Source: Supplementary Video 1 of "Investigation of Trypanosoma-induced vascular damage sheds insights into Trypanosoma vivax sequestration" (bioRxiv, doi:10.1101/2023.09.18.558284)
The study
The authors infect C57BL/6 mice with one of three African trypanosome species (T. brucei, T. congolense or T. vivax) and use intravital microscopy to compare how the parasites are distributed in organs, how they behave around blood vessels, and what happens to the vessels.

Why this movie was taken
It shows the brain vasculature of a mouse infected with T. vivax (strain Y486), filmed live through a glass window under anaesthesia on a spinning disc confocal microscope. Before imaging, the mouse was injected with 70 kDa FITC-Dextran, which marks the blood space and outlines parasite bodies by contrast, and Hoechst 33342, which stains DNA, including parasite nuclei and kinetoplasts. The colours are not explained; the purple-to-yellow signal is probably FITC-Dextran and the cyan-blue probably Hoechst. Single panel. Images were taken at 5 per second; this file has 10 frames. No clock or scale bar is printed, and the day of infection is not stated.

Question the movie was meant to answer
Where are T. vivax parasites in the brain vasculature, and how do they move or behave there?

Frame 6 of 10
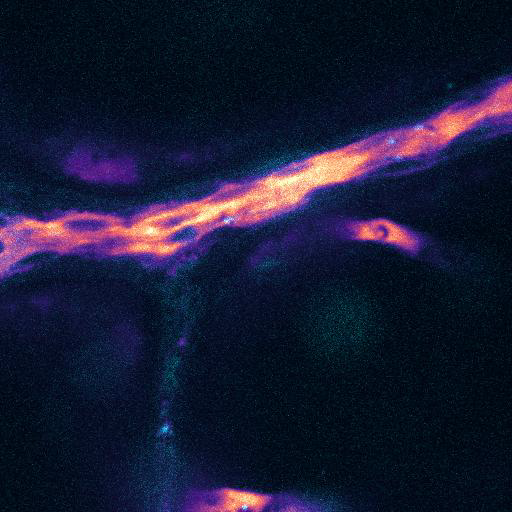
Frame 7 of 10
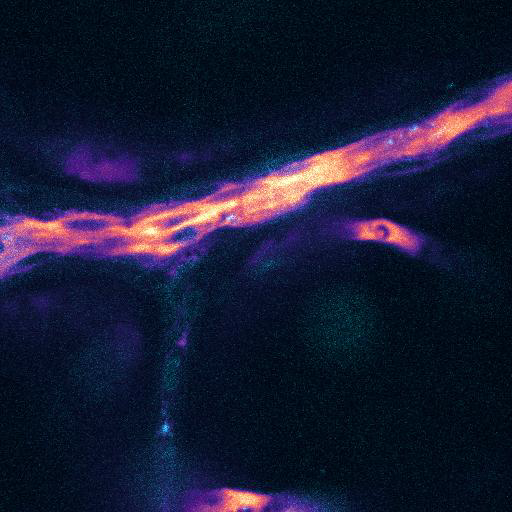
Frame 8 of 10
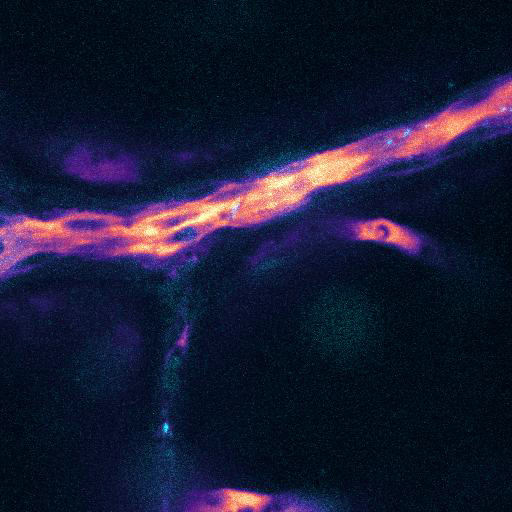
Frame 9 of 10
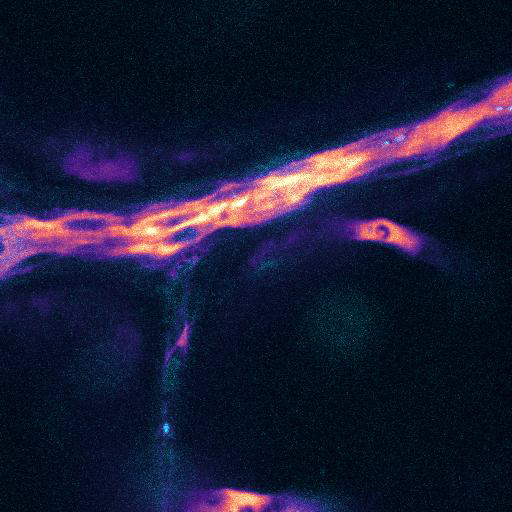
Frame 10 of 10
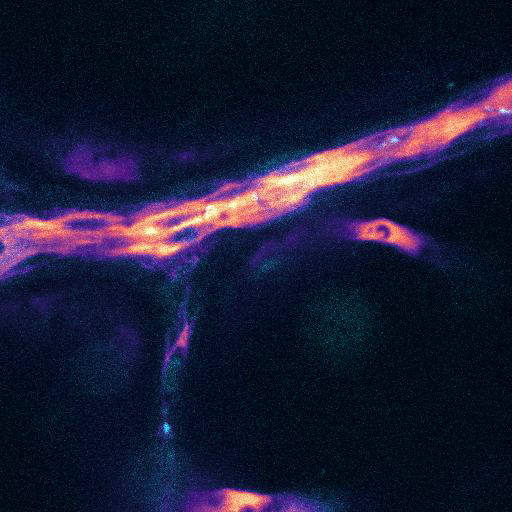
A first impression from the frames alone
Probable parasites in one vessel move in opposite directions along its axis. The frames show a Hoechst-positive spot at the margin holding its place in frames 2-5, then stepping away from the branch and inward in frames 6-10. Over the same frames the wall-side cluster spot steps toward the branch. It is established that trypanosomes swim by flagellar beating and that perfused brain vessels normally carry free cells past quickly. The inference is that plasma here is slow enough for self-propulsion to dominate, so the parasites can patrol the vessel both with and against any flow. This is neither firm sequestration nor passive transport. Converging streams, recirculation near the branch, or mismatched spots could look the same.

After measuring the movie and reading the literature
One parasite nucleus shifts upstream; others drift downstream
In one mouse brain vessel, one wall-side parasite nucleus shifted less than a body length away from a side branch while four other tracked spots moved toward it, which is probably the direction of blood flow; whether the cell swam, crawled or only bent while held to the wall cannot be told.

The tests that would settle this finding, plasma velocity from beads, faster imaging and a labelled parasite body, cannot be run on a ten-frame file. Those that could be run gave mixed support, so the claim is narrow.

What is seen: in one brain vessel of one T. vivax-infected mouse, 1 of 5 Hoechst-positive tracks moves away from the side branch and 4 of 5 move toward it. The field does not drift. The margin nucleus holds within 3 px in frames 2-5, then moves 14 px away from the branch and 10 px inward by frame 8. Frame 9 is probable and frame 10 has two candidates. The two cluster spots move 24 and 51 px toward the branch over the whole clip. The opposition reported by the first reader is therefore real, except that its last step is not safe.

The first reader inferred slow plasma and patrolling. That is not supported. A dextran-excluding shadow moves toward the branch at 49-54 px per frame through frames 7-10, and a faint spot moves 23-31 px per frame the same way in almost the same lane as the margin cell in frames 1-3. Flow is therefore probably toward the branch and much faster than the slow spots. The evidence is thin: equal-step triplets favour this direction 2 to 0 (shuffle p 0.003-0.019), but come from one shadow, and pairwise links (6 v 4, 8 v 7, 5 v 1) are not significant.

What is untested is cause. I favour, at about even odds, a wall-held cell whose nucleus is moved by bending or pivoting: the secure shift is below a measured 28 px body segment, and a dark blob beside it persists in 10 of 10 frames. Against this, no anchor is resolved, the blob could be another cell, and measurement did not confirm that the body lies upstream in frames 5-7. Upstream wall crawling, mislinked cells and local flow changes remain possible.

The other four movies show no opposite translation, but lack comparable flow. The paper reports attached T. vivax with moving bodies and free cells, but I found no directions for this video. Upstream swimming, anchoring and wall crawling are published for T. carassii in zebrafish, and attached T. congolense with moving bodies in mouse brain. What is left as new is one short T. vivax example of a known kind of behaviour.

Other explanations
(1) Frames 8-10 join different cells (margin cell swept off, another arrives): two candidates in frame 10 and a -34 px option fit this; frames 1-8 are continuous and already show the upstream shift. About 20% as the main account; about 50% that frame 10 is mislinked. (2) Upstream crawling or swimming near the wall, in slower fluid: slow +13 px along the margin in frames 1-7 fits; the displacement under one body length and the inward turn do not require it. About 18%. If free in mid-vessel at frames 8-9, it would need about 58-65 px/frame relative to the shadow speed, roughly 120-130 um/s at a nominal 0.40 um/px, against 30-40 um/s usual and just over 100 um/s maximum in blood films; at 0.2 um/px this falls to about 60-65 um/s, so it is not excluded. (3) Recirculation or flow reversal near the branch: the fast spot in frames 1-3 went the other way in nearly the same lane, but flow there in frames 5-8 was not measured. About 7%. (4) Shared vessel motion: excluded as global drift, possible for the first step. About 5%. (5) Slow plasma with self-propulsion dominating, the first reader's inference: not supported, since one shadow and one spot move much faster than the slow tracks; not disproved, because the flow count is small. Reversed playback would swap upstream and downstream for every object but keep the opposition.

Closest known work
Nearest: PMC6759355 (opened, passages), T. carassii in zebrafish: swims against flow when red cells are occluded, never directionally against intact flow, anchors by the posterior end with body free, crawls along vein walls, and slows by rolling or bouncing at the wall. Same: wall-held moving bodies, slowed wall cells, upstream displacement. Left as new: one nucleus of T. vivax in a mouse brain vessel showing a shift under one body length, mechanism unresolved. PMC9307270 (opened, passages), T. congolense in mouse brain: attached cells move body and flagellum, flowing cells travel with red cells; differs in species, no opposite displacement in the passages read. PMC4752354 (opened, passages), T. vivax speeds in blood films without flow. PMC11865532 (opened, passages), T. congolense adhesion under shear. PMC3499580 (title and abstract only), trypanosome motion in blood-like crowding.

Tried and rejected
Global drift. Lane cross-correlation as a flow meter: weak, dominated by slow features. Pairwise shadow linking as proof of flow direction: not significant; only the equal-step triplets were, and they are one object. Body lying upstream in frames 5-7: withdrawn after measurement. Frame 10 as part of the track: ambiguous. Speeds in um/s: pixel size unknown (figure bars and camera specifications suggest roughly 0.2-0.5 um/px). Pancreas and heart videos as replicates: no usable flow tracer.

